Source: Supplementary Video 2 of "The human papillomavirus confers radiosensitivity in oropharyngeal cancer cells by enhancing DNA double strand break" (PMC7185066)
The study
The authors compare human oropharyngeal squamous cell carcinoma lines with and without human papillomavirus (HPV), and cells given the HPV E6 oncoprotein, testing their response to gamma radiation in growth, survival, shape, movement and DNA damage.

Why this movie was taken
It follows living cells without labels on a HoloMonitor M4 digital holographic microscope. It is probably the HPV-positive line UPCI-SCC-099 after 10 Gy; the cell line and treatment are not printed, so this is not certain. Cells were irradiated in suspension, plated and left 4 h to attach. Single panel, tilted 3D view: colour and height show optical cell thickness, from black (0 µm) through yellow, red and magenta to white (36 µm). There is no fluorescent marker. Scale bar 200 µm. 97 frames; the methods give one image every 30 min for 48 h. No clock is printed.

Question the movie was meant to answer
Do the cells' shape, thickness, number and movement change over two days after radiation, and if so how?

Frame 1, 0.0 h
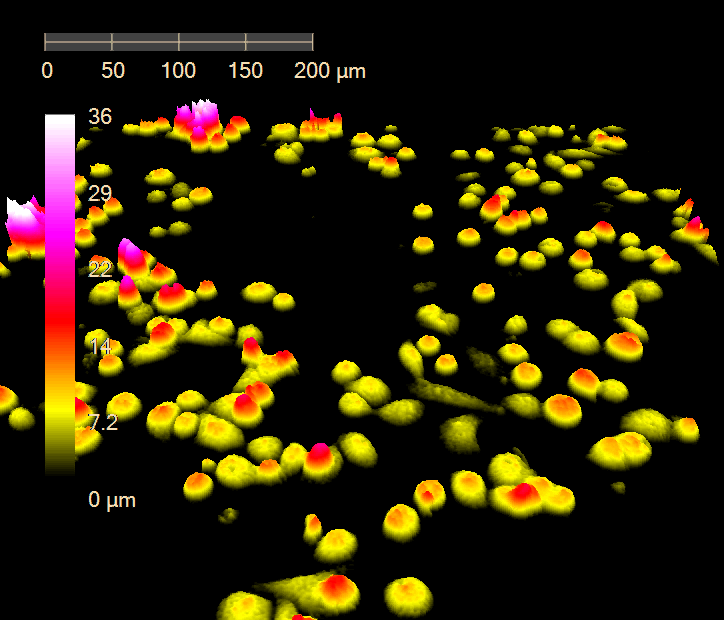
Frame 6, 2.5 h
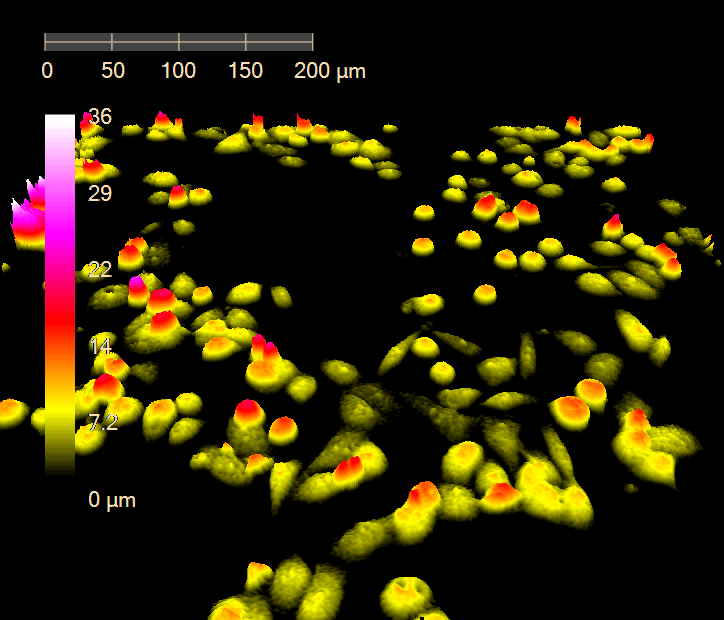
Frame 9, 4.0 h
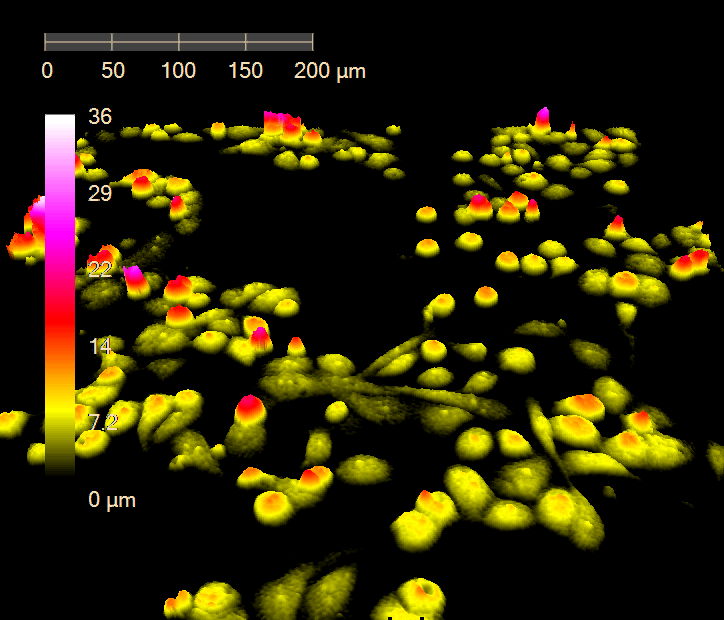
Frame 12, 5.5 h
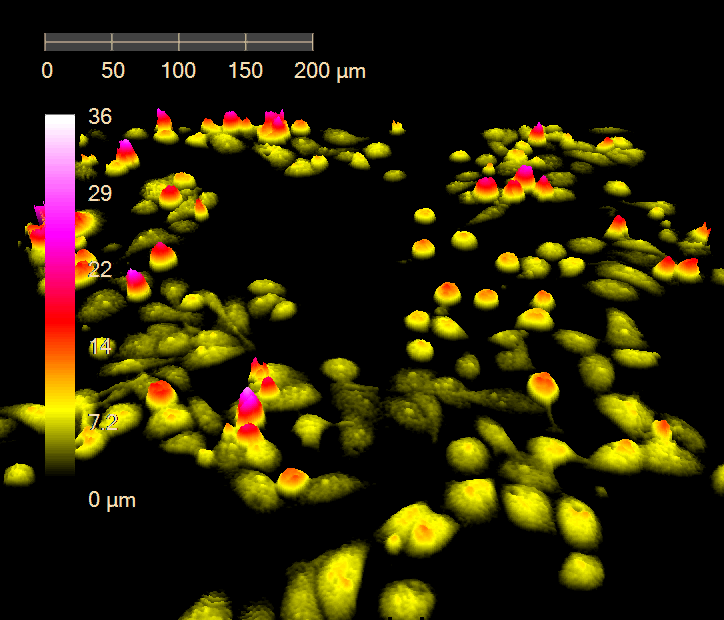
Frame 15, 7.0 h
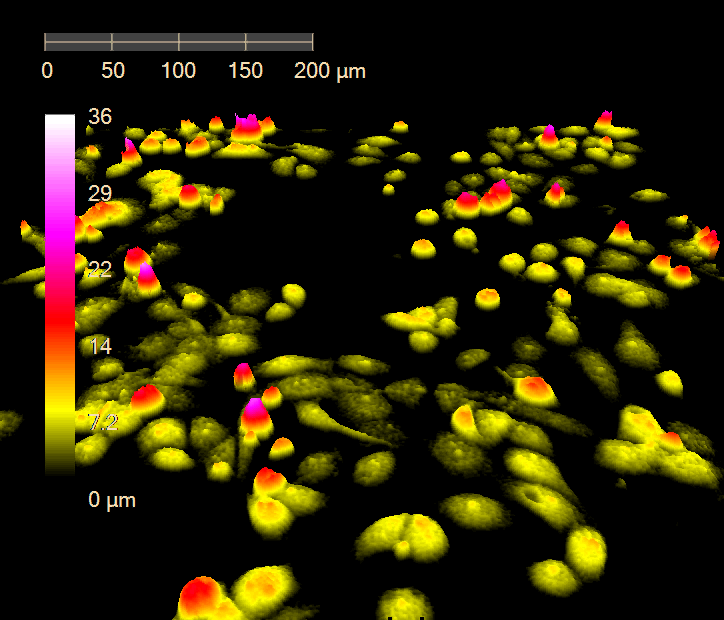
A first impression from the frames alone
No clear division for about 28 h, then several likely ones. The frames show over a hundred carcinoma cells spreading and crawling, yet no clear division was found before about 28.5 h. Two likely divisions follow at 28.5–30 h and more at about 40–48 h. Flat cells are well displayed until 19 h, so the early silence is not simply failed detection. If the cycle is about a day or somewhat longer (assumed), a cycling population this size should have shown many mitoses by then. HPV-positive head and neck lines are known for radiation-induced G2 arrest. My inference is an arrest that some cells leave after a day or more. Replating delay or slow growth of the line could also explain it.

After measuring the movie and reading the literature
Irradiated cancer cells pause before dividing again
In two films of throat-cancer cells that were probably irradiated, no clear division was seen for most of the first day and a few cells divided afterwards, which fits the well-known pause that DNA damage imposes, although no unirradiated film exists to prove it.

The tests that would decide the cause cannot be run here. There is no unirradiated movie and no cell-cycle marker, and neither film states its cell line or dose. What follows is a count of events seen by eye, and an inferred cause.

The first reader claimed that carcinoma cells crawl for about 28 h without dividing and then divide a few times, perhaps on leaving a G2 arrest. The lag is there, but its end was put too late. In the main movie I found five clear or probable divisions. None falls in the first 17 h, but two of the five come before 28.5 h: a clear one at 24.5-25.5 h and a probable one at 23-23.5 h. An ambiguous event at 17.5-19 h, if real, would shorten the silence further. The first reader's pair at 28-31 h is real, and another follows near 40 h. The display drops thin cells near 20 h; that hides late divisions, not early ones, and forbids any rate.

The only other movie, probably the HPV-negative line, shows a similar gap: none of four clear or probable divisions comes before about 31 h. The gap is not perfectly clean. A cell rounds up at 21.5 h and ends as ragged bodies, and other round-ups have unresolved outcomes. Still, the lag is no sign of HPV.

An ordinary radiation checkpoint is the best guess. In Figure 1A the unirradiated HPV-negative line more than doubles between 4 and 24 h, while the irradiated one stays flat. For the HPV-positive line the evidence partly goes the other way: its doubling time is 48 h, and the untreated control grows only about 20% in that interval and faster later. Some silence is therefore expected without radiation, although 20% of roughly 100-126 visible blobs would still be 20 or more net divisions. My own blob count is too crude to test growth. Whether the arrest is in G2, and whether the dividers were ever arrested, is untested.

The phenomenon is known. HeLa cells filmed after 10 Gy delay division for 20 to over 48 h, and HPV-positive head and neck lines are in profound G2 arrest 24 h after radiation. The source paper plots cell numbers and mentions cell-cycle blockage but times no divisions. What is left as new is rough timing of a few divisions. Matched unirradiated films in raw phase, with a FUCCI marker, would settle the cause.

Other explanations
1. Slow line plus replating lag (about 25% as the main cause in the main movie, and very likely a contributor). For: unirradiated SCC-099 goes only from about 225 to 270 between 4 and 24 h (about 20%), then to about 435 at 48 h; stated doubling time about 48 h; so the assumed one-day cycle is wrong here. Against: 20% of the roughly 100-126 visible blobs would still be about 20-25 net divisions; it does not explain the other movie if that is SCC-089.
2. Missed divisions (about 10-15%). For: 30-min sampling, crowding, fast crawling, compressed far field, ambiguous event at 17.5-19 h. Against: the same viewing finds 4 clear divisions later under a worse display, and the sparser movie has a similar gap.
3. Loss of thin cells around frame 40: real, but after most of the silence and acting against late detection; rejected as the cause.
4. HPV-specific arrest: not supported; a similar or longer lag is present in the probable HPV-negative movie.

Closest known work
Nearest: PMC4202296 (opened): HeLa-Fucci time-lapse after 10 Gy; same delayed first division, with a cell-cycle marker; first green phase 20-23 h (modal) if hit in G1, over 48 h if hit in S/G2; different line. 
PMC8329549 (opened): HPV-positive head and neck lines, mitotic entry blocked 5 h after 6 Gy, profound G2 arrest at 24 h; fixed cells, not SCC-099. 
PMC9204973 (opened, passages): G2 arrest at 24 h in HPV-positive lines, far less in HPV-negative HSC4 and SAT; fixed cells. 
PMC7185066 (opened): source; cell numbers only. 
PMC4472673, PMC3941548, PMC4966784: seen in search only. 
Left as new: only rough, label-free times of a few divisions in these two lines.

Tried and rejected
Blob count as a growth curve: too crude. Thick-blob listing in the other movie: mixes round-ups with long-lived dead blebs, so events were checked by eye. Rejected as divisions: frames 28-31, x about 440 (two spindle cells side by side); foreground doublet frames 12-17, x about 420 (two cells already there at frames 1-8); frames 40-44, x about 460; frames 45-47, x about 430 (existing cells move). Loss of flat cells at frame 40 rejected as biology for this question. Not done: matched unirradiated movie, cell-cycle marker, full-size reading of frames 73-97, enlargement of the far upper left.

